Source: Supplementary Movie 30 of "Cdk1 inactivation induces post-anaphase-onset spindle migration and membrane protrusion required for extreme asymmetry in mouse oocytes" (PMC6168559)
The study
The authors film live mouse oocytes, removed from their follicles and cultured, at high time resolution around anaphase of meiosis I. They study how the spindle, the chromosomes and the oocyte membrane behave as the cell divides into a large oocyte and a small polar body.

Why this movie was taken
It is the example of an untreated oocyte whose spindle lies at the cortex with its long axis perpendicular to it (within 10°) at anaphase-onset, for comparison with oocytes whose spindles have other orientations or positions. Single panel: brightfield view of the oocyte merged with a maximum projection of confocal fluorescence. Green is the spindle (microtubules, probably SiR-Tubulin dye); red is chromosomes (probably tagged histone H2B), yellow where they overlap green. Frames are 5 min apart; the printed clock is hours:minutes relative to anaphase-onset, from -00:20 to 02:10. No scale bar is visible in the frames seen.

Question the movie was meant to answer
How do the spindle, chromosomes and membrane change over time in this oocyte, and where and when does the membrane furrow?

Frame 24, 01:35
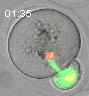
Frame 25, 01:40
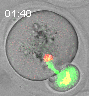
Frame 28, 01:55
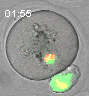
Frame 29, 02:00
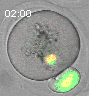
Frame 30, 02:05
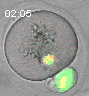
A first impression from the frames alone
Polar-body tubulin becomes a dense, sharply bounded mass that moves as a body and leaves lobes nearly empty. Seen: early on, tubulin forms a fan from the neck with thin haze. From about 01:25 it fills most of the polar body strongly, yet lobes at 01:35, 01:45, 01:50 and 01:55 stay almost tubulin-free with a fairly sharp border, and at 01:50 nearly half the polar body is clear. Over the same period the oocyte's half-spindle dwindles. Known: SiR-tubulin mainly reports polymer. Inference: this looks less like a loosening array carried in mixed cytoplasm and more like new microtubule assembly forming a gel-like network from which clear fluid is squeezed into blebs. It implies opposite microtubule regulation in two cells that may still be connected. Display gain or dye accumulation could exaggerate the rise.

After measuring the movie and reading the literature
Microtubule signal spreads through the new polar body
In the two long enough movies of unequally dividing mouse eggs that were opened, the microtubule dye signal spreads to fill most of the new polar body, but the picture is too saturated to show whether new microtubules form, and nothing measured supports clear fluid being squeezed out.

What cannot be tested comes first: whether microtubules are newly made in the polar body. Two-thirds of the bright pixels are clipped, the picture is a maximum projection, and no opened movie has a second microtubule marker late enough, an inert dye, or late depolymerisation.

When the mouse oocyte divides, half of the anaphase spindle ends up in the polar body. The first reader saw the tubulin there become, from about 01:25, a dense bounded mass with clear lobes, and proposed a microtubule gel squeezing out fluid.

The spreading is real in this oocyte. Strong signal covers 33-39% of the polar body at 00:30-01:00 and 59-71% from 01:25, while oocyte-side signal falls from 19,712 to 7,724 units. The mass shifts with the chromosomes (r = 0.74 over frames 11-31; 0.56, p = 0.05, in the claimed frames).

The squeezing is not supported. Clear space falls from 42-45% at 00:30-00:45, with a peak of 47% at 01:00, to 8-24% in the claimed frames; at 01:50 it is 23%, not nearly half. Lobe signal is above ordinary oocyte cytoplasm in 19 of 20 frames and equal in one. The border in the claimed frames is no sharper than the metaphase spindle's, although frame 18, earlier, is steeper. Lobes look darker in brightfield in 3 of 6 frames and not in the other 3.

My reading, an inference, is that the half-spindle frays inside a small cell that changes shape. Against it, polar-body signal rises about 1.5-fold, fairly late, and the frame-wide sum rises from 36,108 at frame 15 to 47,096 at frame 23. A clipped bundle spread over more pixels would do this too, so real assembly stays open.

Of five other movies, only Movie 1 runs late enough after an unequal division. Its polar body fills, making 2 of 2, but its oocyte has a strong array at the same time, so opposite trends are seen in 1 of 2. Movies 2, 3 and 13 stop too early. In near-symmetric Movie 31 neither half fills, one case only.

The source paper prints the filled polar body in Fig. 8c but cites the movie only for furrow timing. The nearest paper opened, PMC4963123, shows tubulin in polar bodies of fixed mouse oocytes; PMC10654508 shows unequal microtubules at the meiotic neck. What is left as new is a live course in two oocytes, a modest case of a known kind.

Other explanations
1. Net microtubule assembly in the PB near its chromatin, without squeezing (about 28%). For: late rise; frame-wide sum up about 30% between frames 15 and 23; Movie 1's PB also fills; chromatin-driven assembly in oocytes is established knowledge. Against: clipping; Movie 31 shows only a thin re-formed array. Movie 2 (MAP7-GFP) ends too early to test it.
2. Gel that squeezes clear fluid into lobes, the first reader's proposal (about 4%). For: lobes, a moving mass, and lobes darker than the mass in brightfield in frames 24, 26 and 28 (137/143, 137/148, 139/151; about 1 SD). Against: clear area falls; the largest clear patch precedes the dense phase; lobe signal is not below oocyte cytoplasm; the border in the claimed frames is no sharper than a spindle edge; no brightfield difference in frames 17, 19 and 27. No inert dye, so untested directly.
3. Dye accumulation or dye-induced stabilisation (about 8%). For: continuous 100 nM SiR-Tubulin; oocyte cytoplasm signal creeps from 1.4 to 2.7. Against: signal surrounds chromatin and leaves lobes clear.
4. Opposite regulation in two connected cells: opposite trends in 1 of 2 movies; in Movie 1 the oocyte's array is strong while the PB is full. Cause untested; a timing difference would suffice (inference).

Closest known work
Nearest opened: PMC4963123 (passages): beta-tubulin co-localises with RGS2 in telophase mouse oocytes and in their polar bodies, fixed staining. Same: tubulin signal in the first PB. Differs: no time course, lobes or motion. Left as new: only the live course of spreading and the transient clear lobes, in 2 oocytes.
PMC10654508 (opened, passages): tubulin asymmetry between egg and PB sides of the meiosis I midbody, live SiR-tubulin. Differs: concerns the midbody; passages read do not describe PB filling.
PMC6168559 (source, opened): prints the filled PB in Fig. 8c without comment.
PMC3179692, PMC3690527 (abstract openings in searches only): cortex mechanics of PB extrusion. No search result described tubulin-free PB lobes; the searches cover titles and abstracts only.

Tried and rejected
Total tubulin as evidence for assembly: unusable, 65-73% of bright pixels clipped. Border sharpness as evidence for a gel: no sharper than the spindle edge in the claimed frames. Growing clear lobes: clear area falls. Brightfield lobe-mass difference: 3 of 6 frames lobe darker, 3 of 6 not. Movie 2 as a dye-independent test: ends at 00:45. Movie 1 PB area: neck merges PB and oocyte signal in several frames, so read by eye. Against my own reading: late PB rise, the rise in frame-wide sum from frame 15 to 23, and a steep border at frame 18. Outlines were hand-drawn on an 89x96-px movie.

